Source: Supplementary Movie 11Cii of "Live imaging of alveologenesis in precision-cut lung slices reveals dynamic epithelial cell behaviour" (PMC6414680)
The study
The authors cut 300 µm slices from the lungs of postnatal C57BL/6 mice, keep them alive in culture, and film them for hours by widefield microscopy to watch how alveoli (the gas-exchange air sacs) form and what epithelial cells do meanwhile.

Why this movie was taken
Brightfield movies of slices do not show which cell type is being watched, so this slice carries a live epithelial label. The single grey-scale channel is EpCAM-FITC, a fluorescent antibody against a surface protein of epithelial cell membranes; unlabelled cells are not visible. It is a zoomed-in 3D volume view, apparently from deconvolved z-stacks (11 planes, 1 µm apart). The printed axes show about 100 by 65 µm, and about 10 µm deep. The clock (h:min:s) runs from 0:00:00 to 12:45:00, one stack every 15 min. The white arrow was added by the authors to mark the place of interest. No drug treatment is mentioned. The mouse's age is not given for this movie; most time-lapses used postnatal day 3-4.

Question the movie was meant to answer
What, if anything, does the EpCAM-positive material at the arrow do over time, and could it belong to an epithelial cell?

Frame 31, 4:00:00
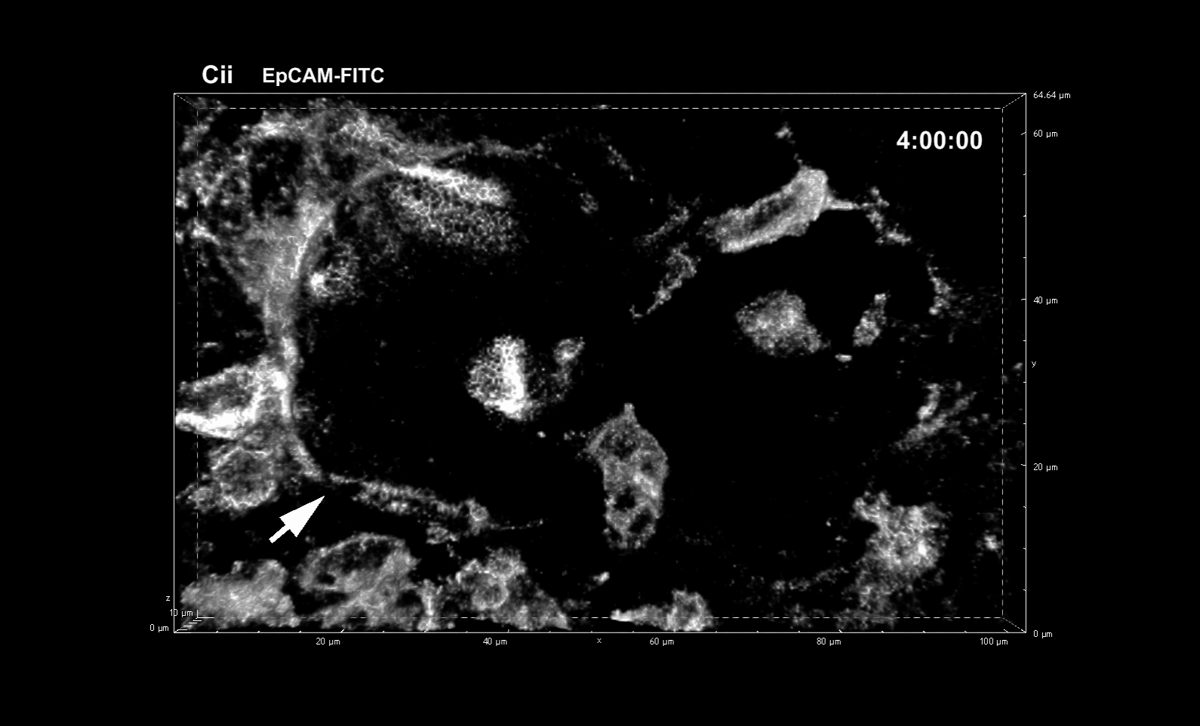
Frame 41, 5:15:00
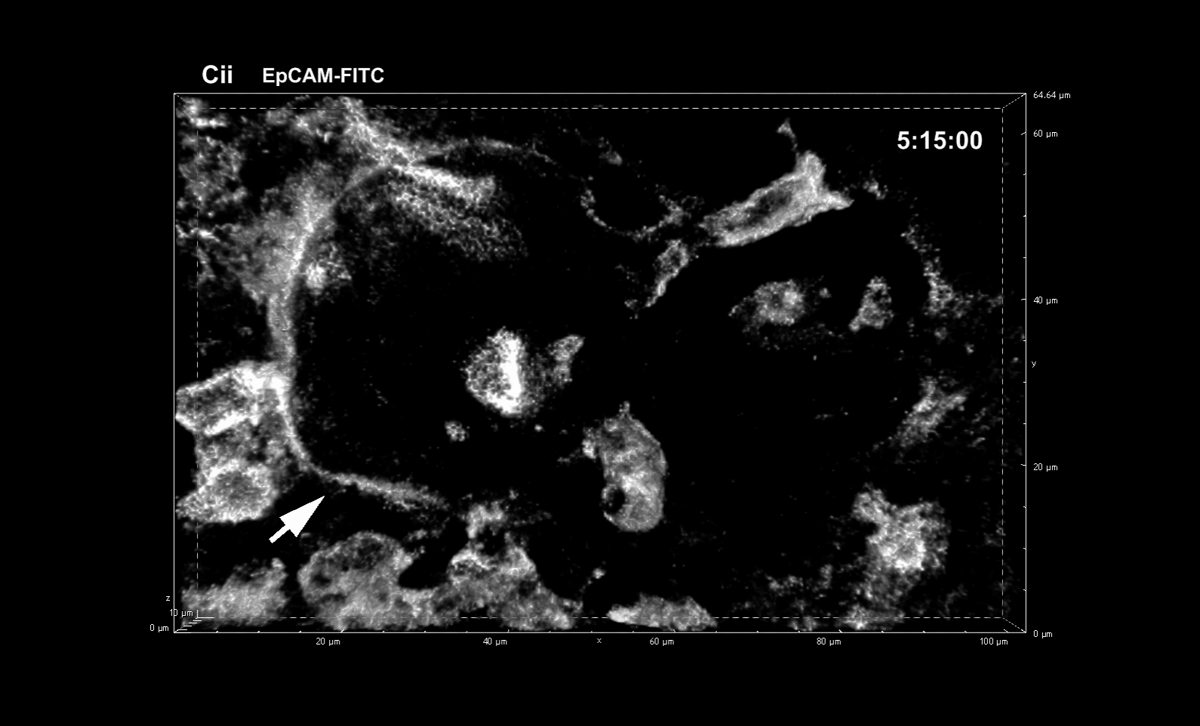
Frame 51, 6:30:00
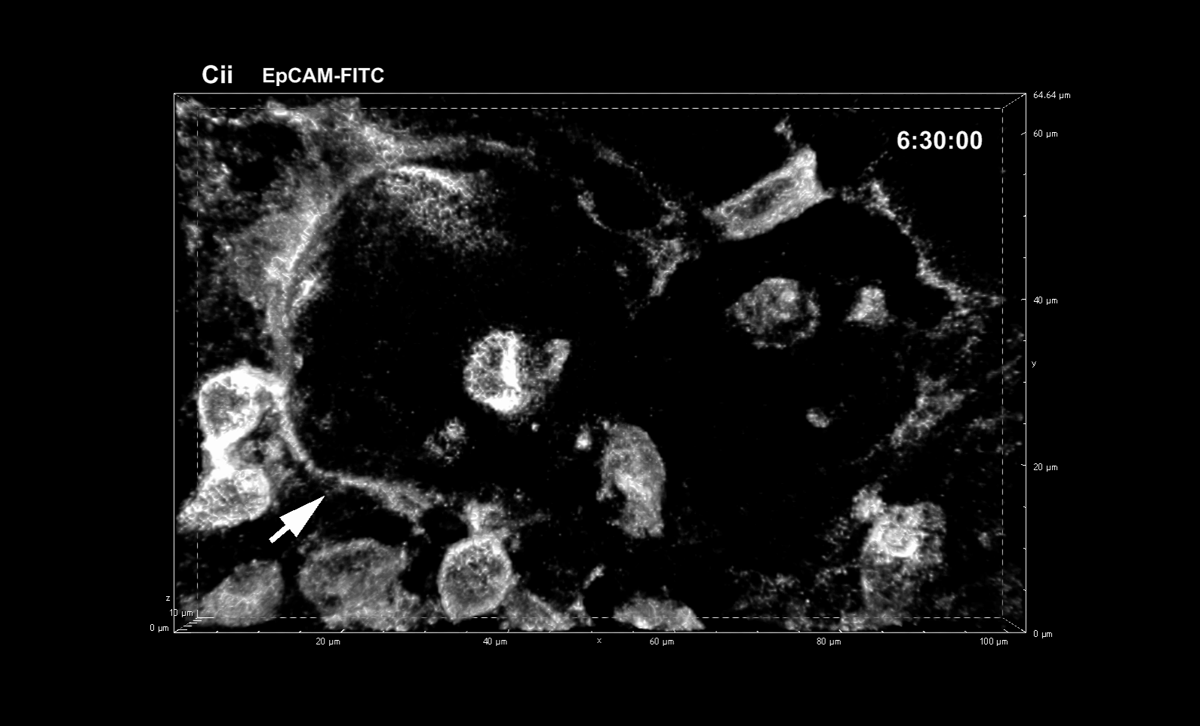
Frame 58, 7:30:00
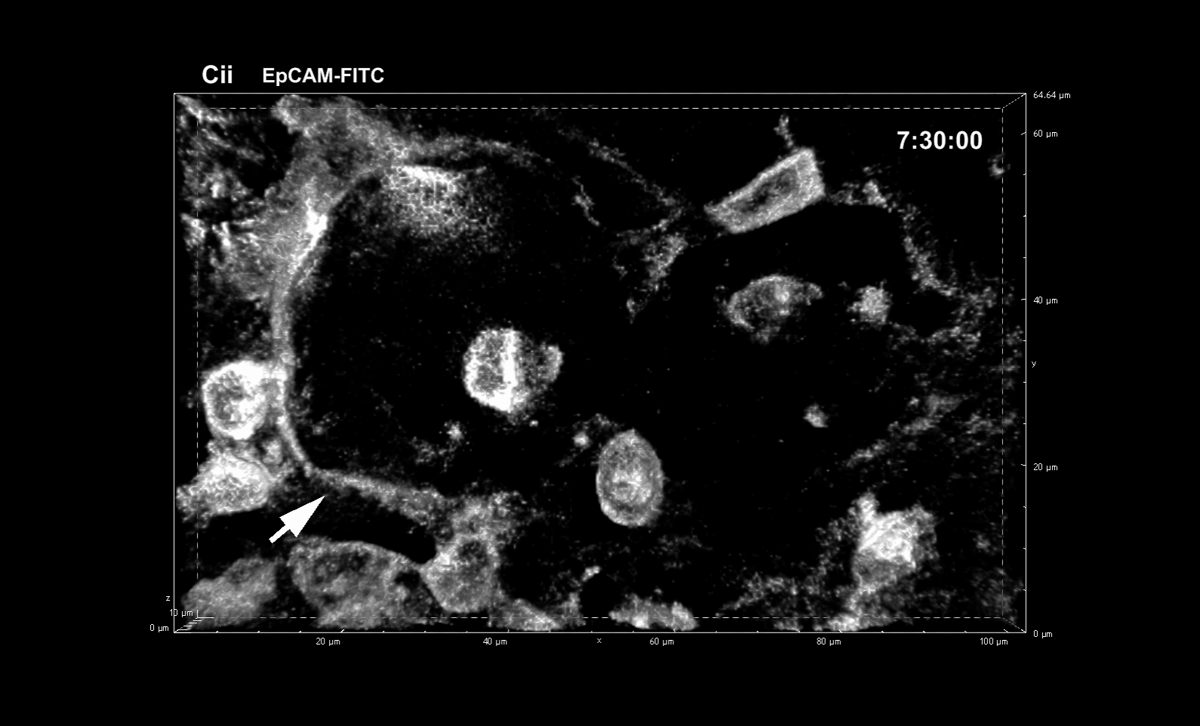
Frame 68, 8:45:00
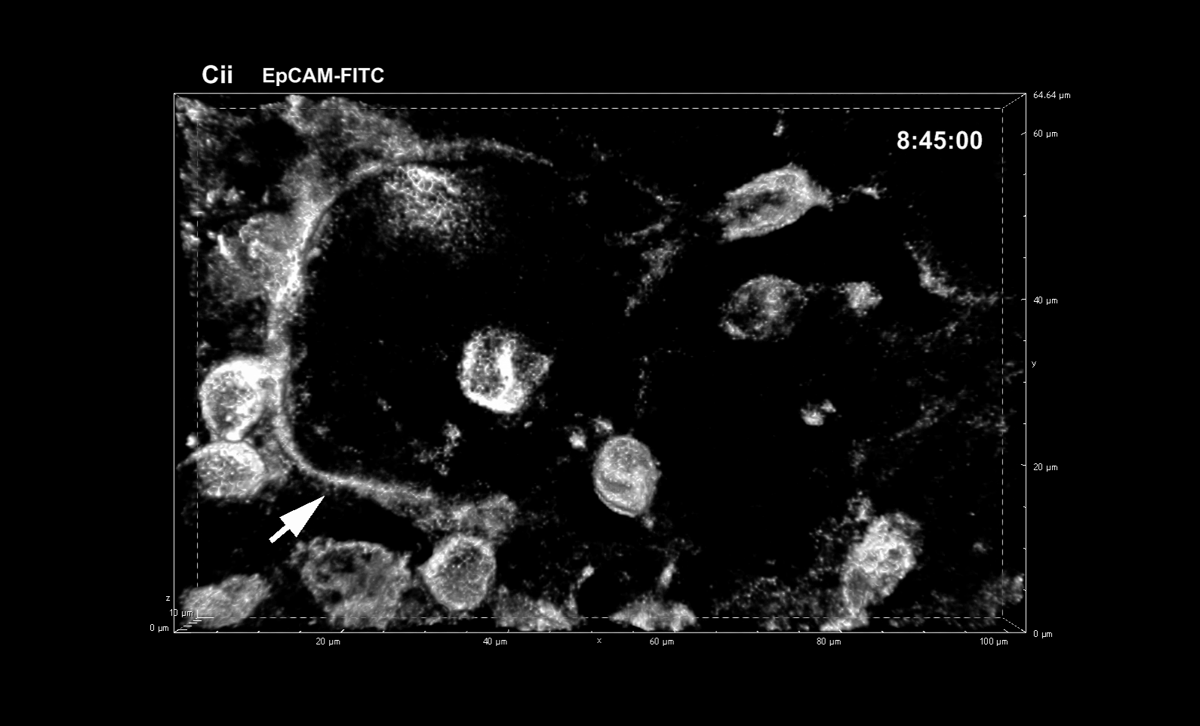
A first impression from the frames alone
A sharp straight EpCAM bar divides the central cell, a side lobe joins its outline, then the bar breaks into a notch. Seen: at about 1:30-2:00 this object is a strong patch and a weaker patch with a gap between them. From about 3:15 the larger part has a straight, very bright edge, with a small separate lobe beyond it. By 6:30-8:00 the lobe fills out and the pair share one round outline, with the bar now internal. The bar weakens after 9:15, a U-shaped notch opens at its end by 9:45-10:30, and one stippled dome remains at the end. The notes say this cell barely changes. Known: EpCAM is a homophilic adhesion protein, and two apposed membranes give about double signal. Inference: the bar may be an interface between two cells or lobes that pair and then lose it (engulfment, fusion, separation or a late division contact), or a fold in one cell crossing the shallow depth. The bar keeps its direction for about 6 h, which suits a real structure better than noise.

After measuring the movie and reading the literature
Bright bar in cell lies at stack edge
One rounded lung cell seems to be cut in two by a bright line, but a second view of the same recording shows DNA on only one side of the line and places the line at the edge of the imaged depth, so a fold or clipped edge of one cell is more likely than a wall between two cells, though this is not proven.

What could not be tested comes first: without raw z-planes, the cause of the bar is inferred. This is one object in one recording.

The object is a rounded EpCAM-positive cell that looks free in an airspace of a P3 lung slice. The first reader saw a bright bar divide it and asked whether two cells had met, or one had folded. The bar is a real signal: from about 3 h to 11 h it is 1.8-2.3 um wide, roughly twice its flanks, and steady in position. It appears in renderings from both sides.

Movie 5Ci shows the same volume from behind with a nuclear dye, and I registered the two. DNA lies on one side of the bar. In 18 of 18 samples from 4 h the body reads 34-57 grey levels and the lobe under 6, as green bleed alone would give. This argues against a second nucleated cell in the imaged depth, but with a limit: the dye fades, and a neighbouring cell with an early nucleus is almost dark by 7.5 h. The fair window is about 4-5 h, and a nucleus beyond the stack stays possible.

The joining is less clear than I first wrote. By eye both parts share one horseshoe outline at 0:00, but a mask splits them until 1.5 h and unites them from 2.25 h. Later the lobe's edge draws in by about 7 um; whether this is retraction or movement in depth is untested.

Opposite views also give depth. The bar sits at the stack face at 32 of 32 time points (median 1.02, where 1 is the face; range 0.85-1.19), the body at 0.81-0.97, the lobe deeper at 0.28-0.71. Two well-matched control cells lie near or beyond mid-depth. The shifts are only a few pixels, the error is near 0.2, and the bar's match is poor around 7.5 h. So the cell is probably clipped, and a side wall or crease there could look like a straight bar. Against this, the one other object clearly at that face, a stippled dome, shows no comparable bar, and the body's depth did not measurably change while its area did.

At 0:00 a DNA-bright, EpCAM-poor object touches the ring and dims as a haze appears in the body. Engulfment is not excluded.

No passage or figure examined in the paper describes this cell. The nearest lung-slice study opened, PMC11949025, does not report it in the passages read. I judge one cell with a lobe lacking detected DNA about 75% likely, and a stack-edge origin of the bar about 60%.

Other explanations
(a) Two nucleated cells that pair and separate: about 10%. For: bar 1.5-2 times its flanks, as two membranes would give; two mask pieces until 1.5 h. Against: no DNA in the lobe at 4-5 h, when neighbours still show it; no parting seen, the lobe shrinks in place. Not excluded: a nucleus could lie beyond the stack.
(b) One cell with a DNA-free lobe and a true doubled or EpCAM-rich boundary between: about 15-20%; it shares the one-cell part of the best reading and differs only in the cause of the bar. Not separable from it without raw planes.
(c) Late division contact: under 2%. One DNA mass, no mitotic figure seen.
(d) Engulfment or fusion: about 4%. For: a DNA-bright, EpCAM-poor object touches the ring at 0:00 and dims as a haze appears in the body by 1.5-2.5 h. A nucleus shifting in depth plus dye fading would look the same; neither was tested.
(e) Noise or one bad frame: excluded. The bar persists over about 30 time points and in two renderings.
(f) Deconvolution piling light into the last plane: plausible contributor, untested.

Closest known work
Nearest opened: PMC6414680 (source, opened by keyword): the same recording; this cell is not described in the passages read.
PMC11949025 (opened by keyword): P5 lung slices, membrane-GFP AT2-lineage cells imaged over 100-150 um depth, round-to-flat changes tracked. Same tissue and similar age; no bar or DNA-free lobe in the passages read.
PMC3206950 (opened by keyword): large blebs on weakly attached rounded cancer cells, within 10 min of serum. Same kind of large lobe; different cells, much faster, often with micronuclei.
PMC9337749 (keyword passages opened): bleb review, general precedent.
PMC5624876, PMC7026421 (entosis; search result only, not opened).
Left as new: at most a slow, hours-long lobe with a straight EpCAM-bright boundary in one cell, unproven.

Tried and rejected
Repeated frames removed (52 real time points). Compression noise rejected: bar in two renderings. Saturation: ratios checked in the reverse view. Green bleed: cannot explain the body's DNA (DNA/green 0.33 or more vs 0.1 or less in the lobe). DNA windows before about 4 h set aside: they straddle body and lobe as the bar moves (lobe window reads up to 13 at 2.5 h). Focus drift as cause: not supported, well-matched controls keep roughly steady depth (upper cell -0.22 to -0.48, round right cell -0.06 to 0.32). Poor parallax matches (left rounded cells, lower-right cell, late arrow process) not used; the bottom round cell ranges 0 to 0.6.

